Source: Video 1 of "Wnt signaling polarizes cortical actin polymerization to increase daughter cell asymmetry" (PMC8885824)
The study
The authors film Q neuroblast lineage cells dividing in living, anaesthetised L1 C. elegans larvae by spinning-disk confocal microscopy (100x objective), and ask what sets the sizes and fates of the two daughter cells.

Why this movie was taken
It is part of the basic description of the division of the Q.p cell, here QR.p, the one on the right side of the animal. Non-muscle myosin II is known to help set daughter size in some other neuroblasts, so its distribution was checked here. No mutation or treatment is mentioned. Green is NMY-2::GFP (non-muscle myosin II). Magenta is not explained for this movie; in the paper's other movies of this cell it is mCherry on the plasma membrane and on histone (chromosomes), so it is probably the same here. Single panel, 6 frames, one every 30 s; the printed clock runs from 0.0 to 2.5 min. No scale bar is visible in the frames shown, and the anterior and posterior sides are not labelled.

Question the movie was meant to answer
Where is myosin II in the QR.p cell as it divides, and does its distribution change over time or differ between the two sides of the cell?

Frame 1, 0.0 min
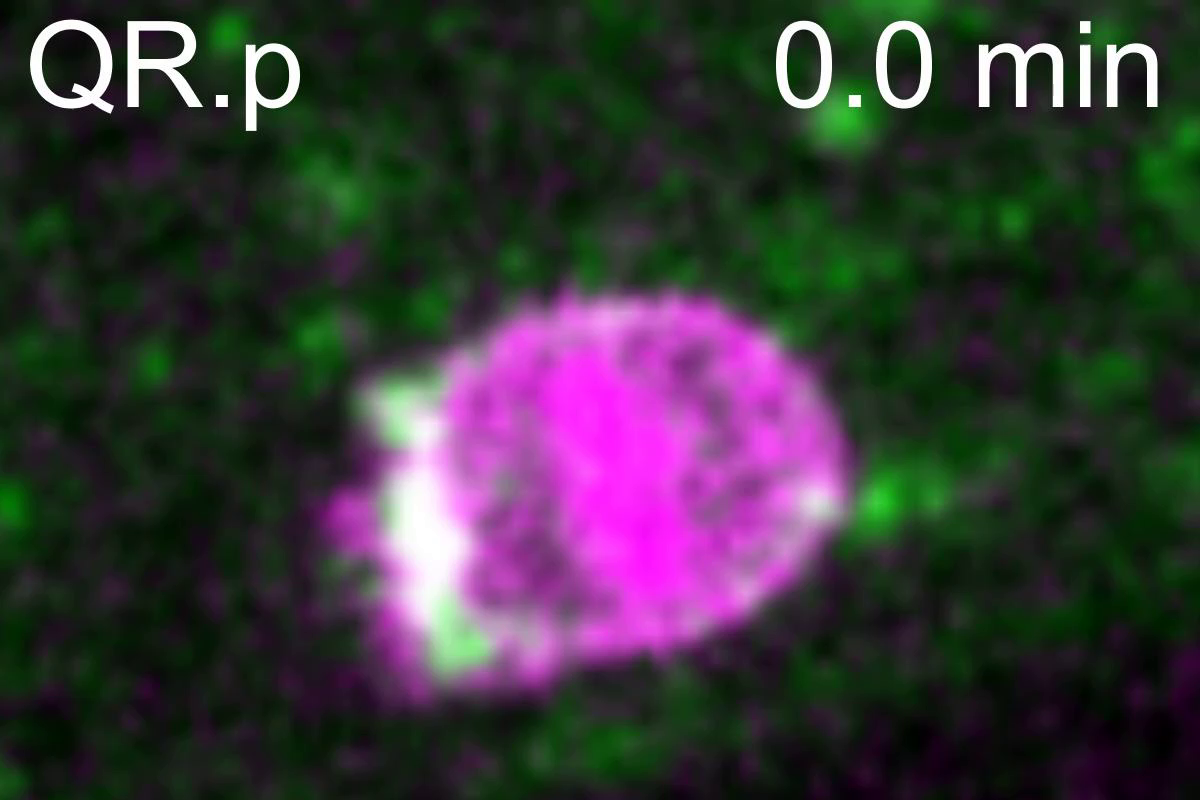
QR.p is a neuroblast that, in the known lineage, divides unequally: its larger anterior daughter, QR.pa, divides again to make neurons, while its smaller posterior daughter, QR.pp, dies by apoptosis. Daughter size depends on where the furrow cuts, which the spindle can set by its position. The cortex can also contribute: myosin II pulls on actin filaments to build tension, and in the sister neuroblast Q.a, earlier work found myosin enriched on the side that becomes the smaller daughter. This movie asks whether QR.p has such a bias, using NMY-2::GFP with what is probably an mCherry membrane and histone marker.

QR.p appears to be in metaphase: its chromosomes form one dense plate across a rounded cell, roughly midway along its length, with no separated sets and no furrow. Myosin is already uneven, with a thick band at one end, a small spot near the opposite pole and only weak patches along the rest of the cortex. Because membrane marker extends beyond the band, it could be polar cortex, the base of a protrusion, or a contact or remnant from the previous division. Without an axis label, I cannot say which daughter that end will form. Whether the band persists, spreads or gives way to an equatorial ring should help distinguish these.

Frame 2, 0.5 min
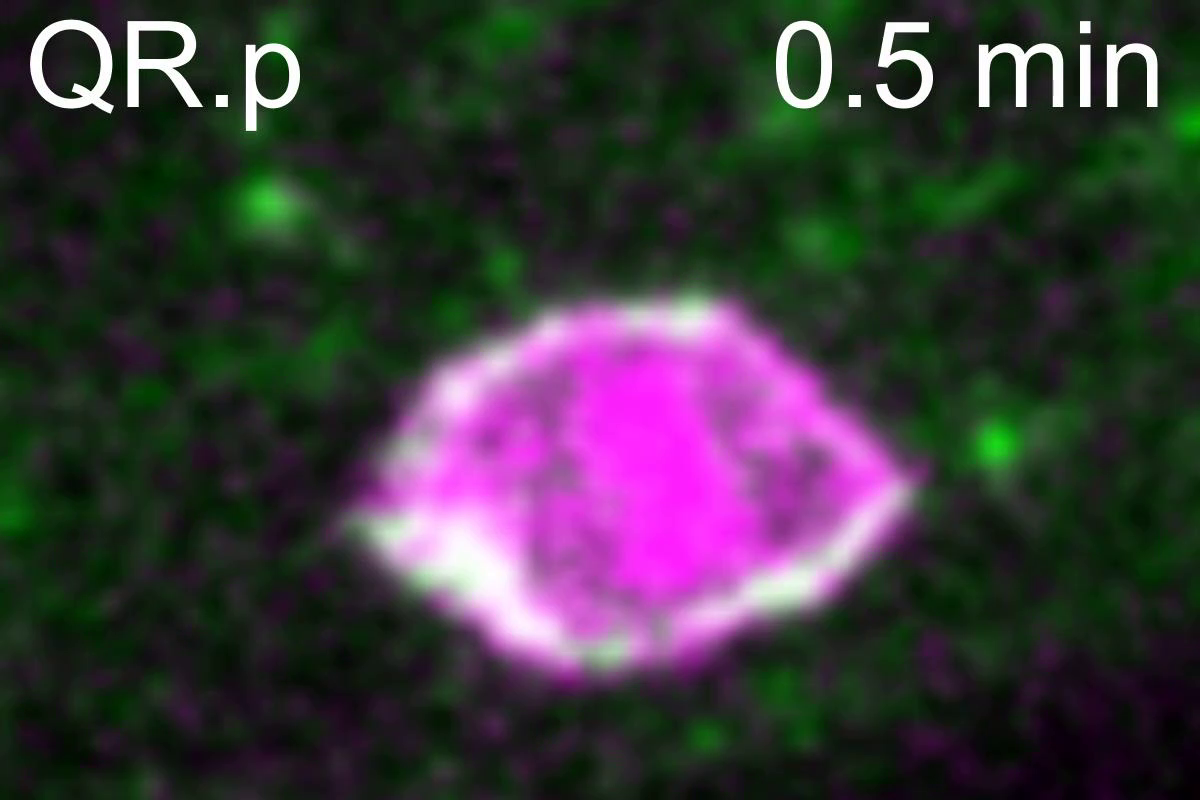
QR.p is recruiting or redistributing myosin II across more of its cortex while its chromosomes remain in one central mass. NMY-2 now outlines much of the cell, including a strong stretch on the flank near the opposite pole and patches close to both ends of the chromosome plate. The original band no longer caps its end squarely: the brightest myosin lies along one flank there, so the bias is weaker but still present. This favours a dynamic cortical pool over a purely static remnant, although a small focus shift could contribute.

The cell has also lengthened across the plate, along the expected spindle axis, and both ends have become pointed. The chromosome mass looks slightly broader, so QR.p may be near anaphase onset, but no two sets are resolved and no furrow has formed. Rising RhoA activity, which drives myosin assembly in other dividing cells, is a probable cause. The tapered ends could reflect cortical tension or attachment to surrounding tissue.

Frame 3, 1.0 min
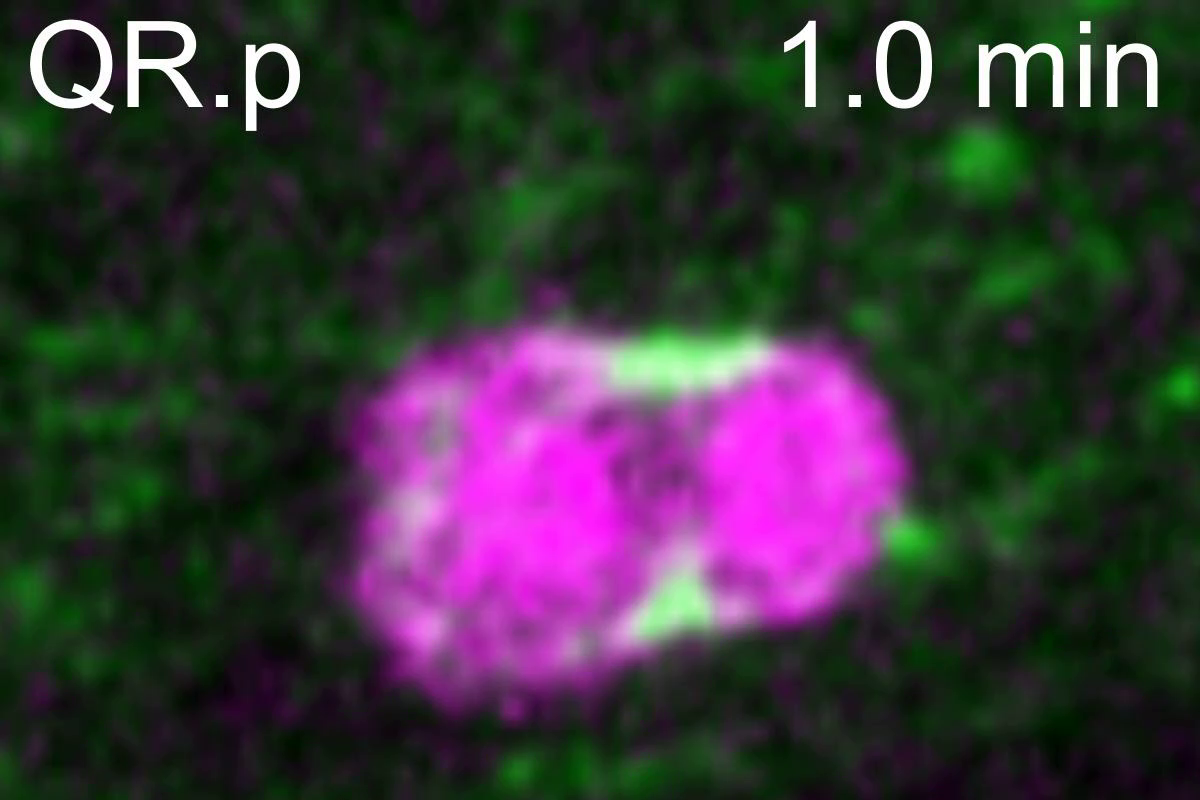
QR.p has gone through anaphase and started cytokinesis within 30 s, moving its cortical myosin II from a broad outline to the equator. Two chromosome masses now lie on either side of a clearer gap, and NMY-2 is concentrated on both flanks of that gap, as expected for a contractile ring seen in cross-section. One flank has folded inward as a myosin-filled wedge while the other is a broader, only slightly indented band, so the furrow is probably ingressing unevenly. In other animal cells, the central spindle activates RhoA at the equator while asters lower contractility at the poles; local assembly and cortical flow could both contribute here.

The furrow is off-centre, leaving a larger half on the side that held the early myosin band, presumably the future QR.pa. That band has faded to weak patches, and the smaller half shows no broad polar enrichment. This argues against a Q.a-like myosin bias toward the smaller daughter.

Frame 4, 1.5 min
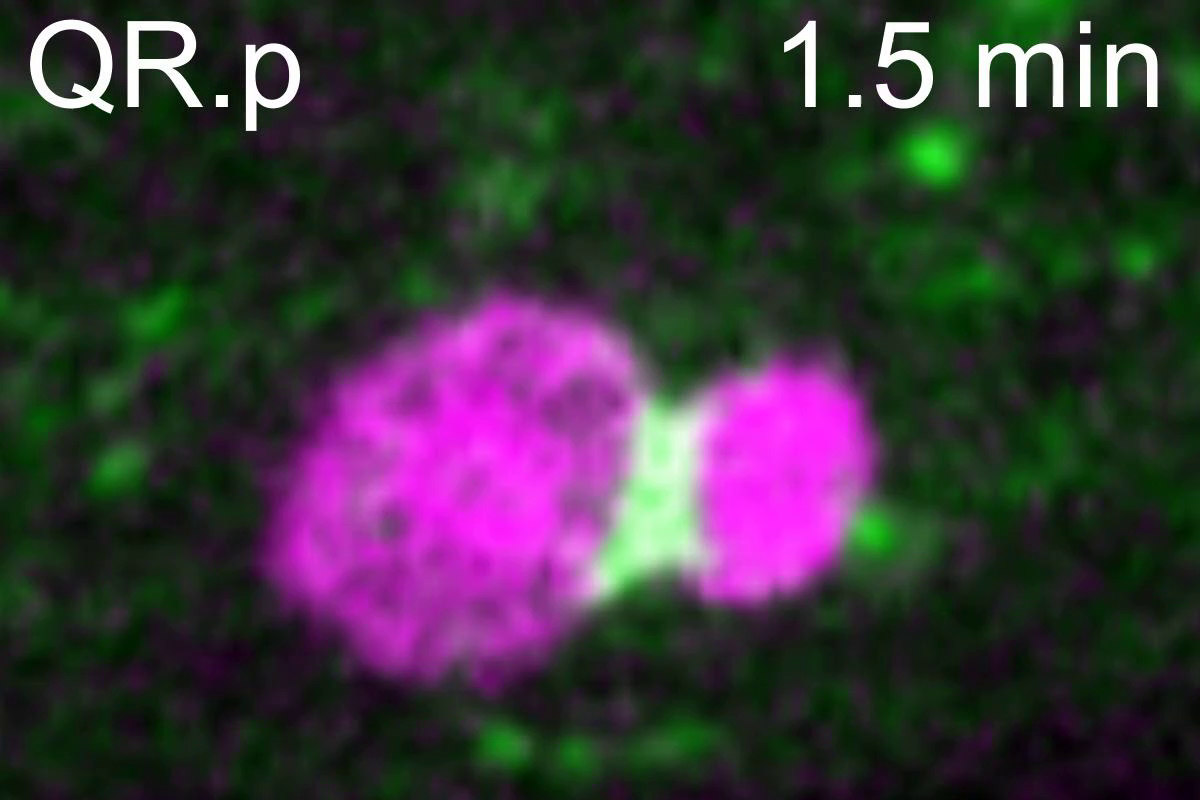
QR.p has advanced its furrow from both flanks, so two rounded daughters are now joined by a myosin-rich neck. NMY-2 fills this neck from edge to edge instead of marking two separate flanks. The ring has probably narrowed, but its walls may also be merging through tilt, projection or limited depth resolution. The neck is still broad, so this is an actively constricting ring, not yet a thin midbody.

The size difference has grown: the presumptive QR.pa half has expanded away from the furrow, while the QR.pp half has become slightly shorter and more compact. Cytoplasm may be squeezed through the open neck into the larger half, although a focus shift could exaggerate this. No myosin-rich cap accompanies the compaction, further weakening a Q.a-like mechanism at this stage. The small spot beside the QR.pp pole persists without spreading; it could be a local contact or lie outside the cell.

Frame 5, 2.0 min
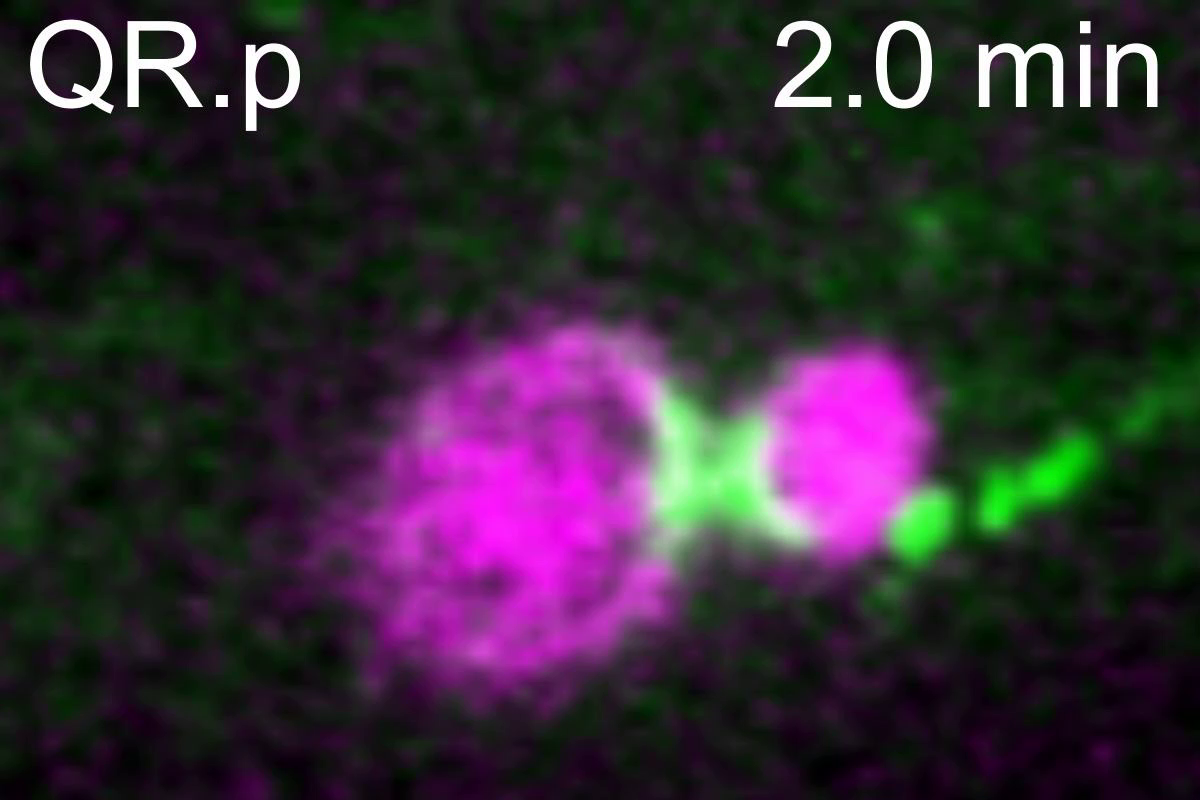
QR.p's contractile ring has narrowed further, its NMY-2 waist by roughly 40% in 30 s, turning the broad neck into an hourglass bridge. NMY-2 is strong throughout it, flaring onto the membrane facing each daughter and reaching a short way along one flank of QR.pp. The gap between the facing surfaces is wider, but the centres of the two daughters are no farther apart. The bridge therefore probably looks longer because constriction has drawn furrow membrane inward and rounded the facing sides, rather than because the daughters have pulled away. The waist is still wide, so closure is incomplete. Both daughters carry a flare, with no clear bias beyond the larger face on QR.pa.

The spot beside QR.pp, already there outside the membrane outline, is brighter and now lines up with a newly visible row of NMY-2 foci running beyond the cell. It is probably neighbouring tissue or a trailing process rather than a polar myosin cap, and a focus shift could have brought the row into view. Both daughters' outlines are about a tenth smaller and the membrane signal is weaker, which also fits a focus change. Their area ratio stays near 2.5 to 1, so the unequal split gained during ingression is maintained.

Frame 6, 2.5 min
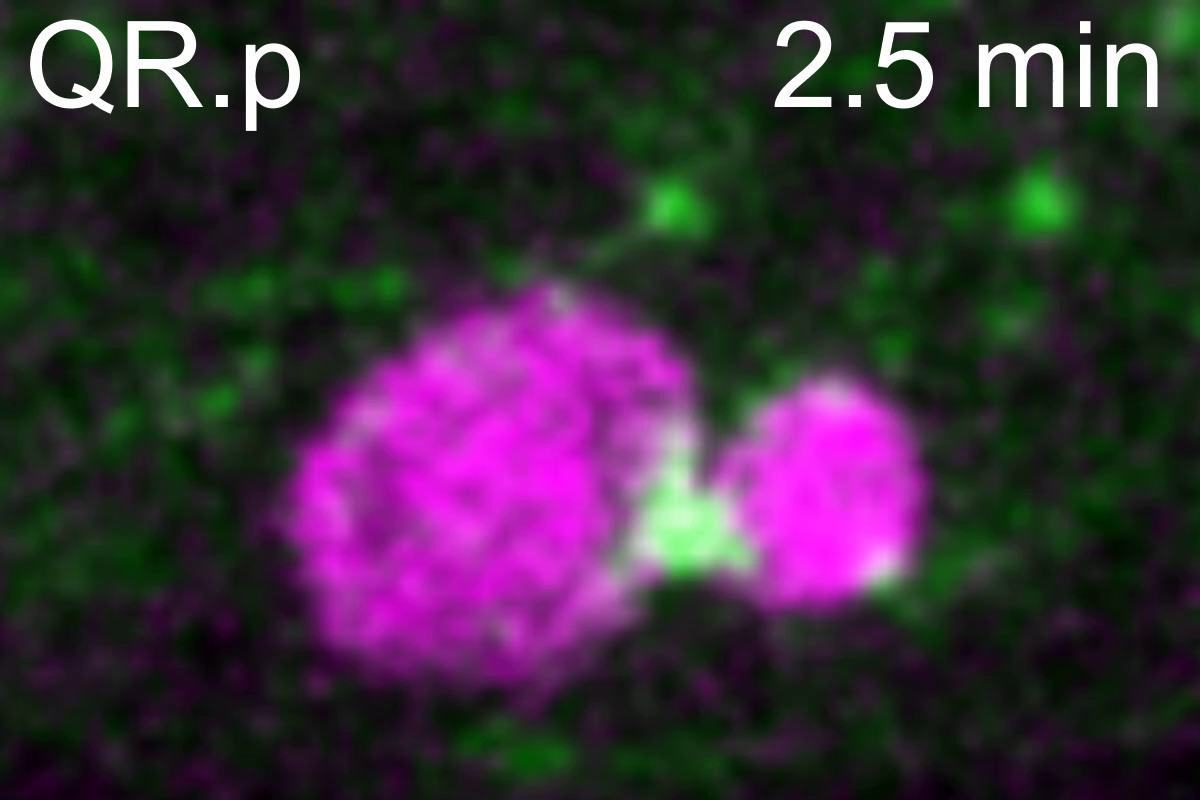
QR.p is nearing the end of cytokinesis: its contractile ring has condensed from an hourglass into a more compact NMY-2 mass, about a third smaller in area and modestly narrower at the waist. The mass sits toward one flank of the interface, with a cleft between the cells on the other flank and a tail of myosin along QR.pa's face. This fits a ring closing off-centre, as the uneven early furrow suggested, though tilt may contribute. The facing surfaces are closer beside the cleft, yet the daughters' centres are slightly farther apart. QR.pa has therefore probably filled out toward the bridge, rather than the two cells moving back together. I cannot tell whether the membranes have separated.

The row of outside foci has vanished and others have appeared elsewhere, supporting a focus shift. A small patch now overlaps QR.pp's outer edge, so my neighbouring-tissue reading is less secure; a local cortical patch is possible, but it is not a broad cap.

Overall, myosin was uneven early, then concentrated at the furrow without a sustained bias toward QR.pp. QR.pa's outline is now the largest of the series, and the area ratio has risen from about 1.8 to 1 at furrow onset to 2.7 to 1. An off-centre furrow began the inequality, but much of it appeared during ingression, so cytoplasmic flow or membrane expansion into QR.pa may also contribute. This movie does not test these causes.

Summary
QR.p divides by moving cortical myosin II from a broad, uneven distribution to one contractile ring, which pinches it into unequal daughters. At 0.0 min the chromosomes formed a roughly central plate, and NMY-2 was thickest at one end. By 0.5 min it outlined much of the cortex, still patchy, as the cell lengthened. By 1.0 min the chromosomes had separated and myosin lay on both flanks of an off-centre furrow, with the broad cortical signal much weaker. Myosin filled the neck between two rounded daughters at 1.5 min, an hourglass bridge at 2.0 min, and a compact mass near one flank of the interface at 2.5 min. Meanwhile the ratio of the daughters' outlines, by area, rose from about 1.8 to 2.7. Final membrane separation was not resolved.

In other animal cells, the spindle activates RhoA at the equator, and myosin then draws the membrane in along actin. That probably happens here, but neither RhoA nor actin was imaged. The larger daughter is presumably QR.pa and the smaller QR.pp.

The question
NMY-2 was uneven around the cortex before anaphase, then concentrated at the furrow from 1.0 min to the end, so its distribution clearly changed. The two sides differed before anaphase: the future larger side held about 2.3 times as much cortical signal above background at 0.0 min and 1.5 times at 0.5 min. At 1.0 min the two poles were equal, and to 2.5 min I saw no broad cap on either daughter, apart from a small patch near the QR.pp pole.

The movie answers the change over time clearly, but the side-to-side comparison only partly. It shows one cell every 30 s, without axis labels, and the brightest myosin is saturated, so those ratios are rough. The early band may not be general: in the companion QL.p movie NMY-2 was nearly even at metaphase, and later work across several cells found no significant NMY-2 asymmetry in Q.p [PMC11125515]. The movie does not test what sets daughter size.

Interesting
1. The early myosin band lay at the end that became the larger daughter, the reverse of the bias reported in Q.a. It is also rich in membrane marker, so it could be a remnant of the previous division, a neighbour contact, folded membrane or real polar cortex. In the paper's F-actin movie of QR.p, actin is thick at that same end and is still there during cytokinesis, whereas this myosin band is almost gone by 1.0 min. I am confident of its position, not its origin. Filming from the previous division, or expressing tagged NMY-2 only in Q cells, would test this.

2. Much of the size difference arose after the furrow formed. The metaphase plate at 0.5 min already left about 58% of the cell's outline on the future QR.pa side, the furrow at 1.0 min about 64%, and the final split about 73%. An off-centre spindle may begin the asymmetry, as a spindle-dependent mechanism reported for Q.p would predict [PMC11125515], and cytoplasmic flow or anterior membrane expansion may then enlarge it. The paper's wve-1 knockout movie, where QR.p daughters look nearly equal, makes branched actin a candidate. I am moderately sure of the rise, since single-view areas are sensitive to focus and tilt. Volume imaging of tubulin and membrane every few seconds, with spindle forces and WVE-1 perturbed separately, would separate these.

3. The final myosin mass lay toward one flank, suggesting off-centre ring closure, perhaps because of uneven ring contractility or adhesion to neighbours. My confidence is low to moderate because of tilt. End-on reconstruction of the ring in several cells would show whether the direction is consistent, and weakening adhesion could test its cause.

